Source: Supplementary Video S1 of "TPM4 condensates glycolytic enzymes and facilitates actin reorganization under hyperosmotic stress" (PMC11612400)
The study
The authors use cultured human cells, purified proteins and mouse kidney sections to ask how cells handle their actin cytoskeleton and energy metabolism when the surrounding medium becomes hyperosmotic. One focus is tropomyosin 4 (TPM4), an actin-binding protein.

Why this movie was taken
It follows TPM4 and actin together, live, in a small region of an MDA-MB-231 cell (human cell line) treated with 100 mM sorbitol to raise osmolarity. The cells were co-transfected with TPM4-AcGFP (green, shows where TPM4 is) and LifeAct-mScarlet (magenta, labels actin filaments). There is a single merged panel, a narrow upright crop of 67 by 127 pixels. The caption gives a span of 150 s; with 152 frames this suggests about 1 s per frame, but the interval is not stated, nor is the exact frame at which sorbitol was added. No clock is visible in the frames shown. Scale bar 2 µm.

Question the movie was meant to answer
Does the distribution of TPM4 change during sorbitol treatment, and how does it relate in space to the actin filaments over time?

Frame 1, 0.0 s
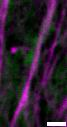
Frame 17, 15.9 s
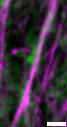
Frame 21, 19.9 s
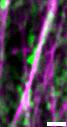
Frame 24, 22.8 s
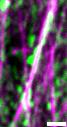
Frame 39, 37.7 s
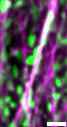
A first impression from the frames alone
The sites where TPM4 will condense are marked by loose TPM4 enrichment before any condensate exists. Seen: from 0 to 12 s a hazy TPM4 patch sits on the bundle flank and a dim TPM4 band on the upper bundle. The main focus sharpens inside that patch at about 16 s, and the bright coat forms on that same upper stretch, while the more strongly LifeAct-labelled lower bundle starts with little TPM4. Established: surfaces that locally enrich a protein can lower the barrier to phase separation. Inference: existing TPM4-rich filament segments or a local partner, such as myosin or a particular actin isoform, may template where osmotic condensation starts, so the response would be pre-patterned by actin identity and not by crowding alone. The sorbitol addition time is unknown, so the haze could itself be the earliest response.

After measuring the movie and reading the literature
Faint TPM4 haze marks early condensate sites
In one small field of one cell, spots already slightly richer in the actin-binding protein TPM4 tended to be where its first dense material appeared seconds later, but the link faded for later droplets and its cause was not tested.

This rests on one field of one cell, and the key tests of cause could not be run: no logged sorbitol time, no cytosol-volume marker, no myosin or isoform label, no repeat shock. The second movie starts with condensates present and cannot test repetition.

When a cell is squeezed osmotically, TPM4 collects into dense material on and between actin cables. Are the places foreshadowed? Partly. From frame 1 TPM4 is uneven: a hazy patch on the main cable's flank is about 2.5 times the field median and the upper cable 2.3 times, and these ratios do not grow over 12 s. The patch sharpens at about 16 s, and the cable follows within 1-2 frames. Across the field, resting TPM4 separates pixels that become bright from others with AUC 0.97 at frame 20 and 0.91 at frame 26, against a shifted null near 0.5 (maximum 0.72); LifeAct gives 0.89 and 0.81. Away from the cables, excluding the patch, 6 of 6 early droplets and 12 of 16 at frame 26 lie on above-median haze (p=0.003 and 0.011).

Several measurements narrow this. Peak positions within cables are not predicted beyond shifted positions. Along the main cable the correlation is 0.62 at frame 18 but 0.26, not significant, at frame 26. Ten off-cable droplets newly seen by frame 26 average only the 61st haze percentile (p=0.16). Relative to its own baseline, TPM4 begins rising at frames 19-20 nearly everywhere, so haze does not set timing. The lower cable, said to start with little TPM4, has only modestly less, and condenses too.

The haze may not be strictly pre-shock: both channels brighten over frames 1-14. Yet published 10 s and 20 s panels resemble frames about 20 and 28-32, which would place 0 s near frame 10, after haze is visible (matched by eye, 1 s per frame assumed).

The source says condensates wet actin, and Fig. 2g displays the haze; passages read do not comment on prediction. Condensates become more distinct after latrunculin B, so intact actin is not required. The nearest opened precedent is TPX2, which binds microtubules and then condenses there.

My conclusion: the haze and early spatial correspondence are seen. That TPM4 already bound to filaments recruits more is the likeliest reading, inferred. Templating by actin identity or myosin is untested, and local concentration remains a live rival. A long baseline with a volume marker and repeated shocks in many cells would decide.

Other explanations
1. Concentration only: thicker or organelle-free cytoplasm holds more TPM4 and crosses threshold, with no template. About 20% as the whole story, likely contributing off-cable. For: pixels that never brighten average the 0.37 haze percentile; a dark area stays dark for most of the movie. Against: flank patch has no LifeAct excess (1.01), but LifeAct is a poor volume marker. Needed test, not possible here: inert cytosolic marker.
2. Haze is the earliest osmotic response. About 10%. For: sorbitol time unstated; both channels brighten from the start. Against: haze/median flat from frame 1; published 10 s and 20 s panels resemble frames about 20 and 28-32, which puts 0 s near frame 10 if 1 s per frame (by eye; actin-spot dimming and recovery agree). Needed test, not possible here: logged addition and long baseline.
3. Focus change bringing existing foci into the plane. About 5%. For: new LifeAct fibres at frames 22-26, more green fine structure. Against: stable cable width. No z-stack, so not excluded.
4. Bleed-through or display scaling: rejected as sole cause (patch has no LifeAct excess; prediction survives conditioning on red).

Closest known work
Nearest, opened: PMC6959270, TPX2-tubulin condensates form preferentially on pre-existing microtubules, TPX2 bound first and later beading up; same principle, different protein, filament and trigger. Left as new here: only that, in one field, resting TPM4 predicts early osmotic condensate positions better than LifeAct does. PMC11612400 (source, opened): same movie and wetting; no site prediction in passages read. PMC11648614 (opened): N-WASP prewetting on lipid bilayers; reconstituted membrane. PMC10427612 (opened): NELF clusters followed before growing into condensates in stressed cells; not on filaments. PMC7948973 (opened): review of hyperosmotic phase separation; concentration dependence. PMC12262303 (opened): hyperosmotic DCP1A condensates, mobility. PMC4742800 (abstract only): Tpm4.2 recruits myosin-2A to stress-fibre actin; partner idea untested here.

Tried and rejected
Random-point droplet null replaced with whole-pattern shifts that keep autocorrelation: off-cable result survives, on-cable result does not. Fixed-threshold timing (rho about -0.62) is biased because brighter pixels cross sooner; scale-free onset removes most of it. Half-rise timing (-0.58) is affected by saturation after frame 19 and not relied on. Compact actin spot as the site: its own TPM4 is below median (0.69) and it lies about 20 px, roughly 2 µm, from the patch. Bleed-through and drift checked, repeated frames checked.

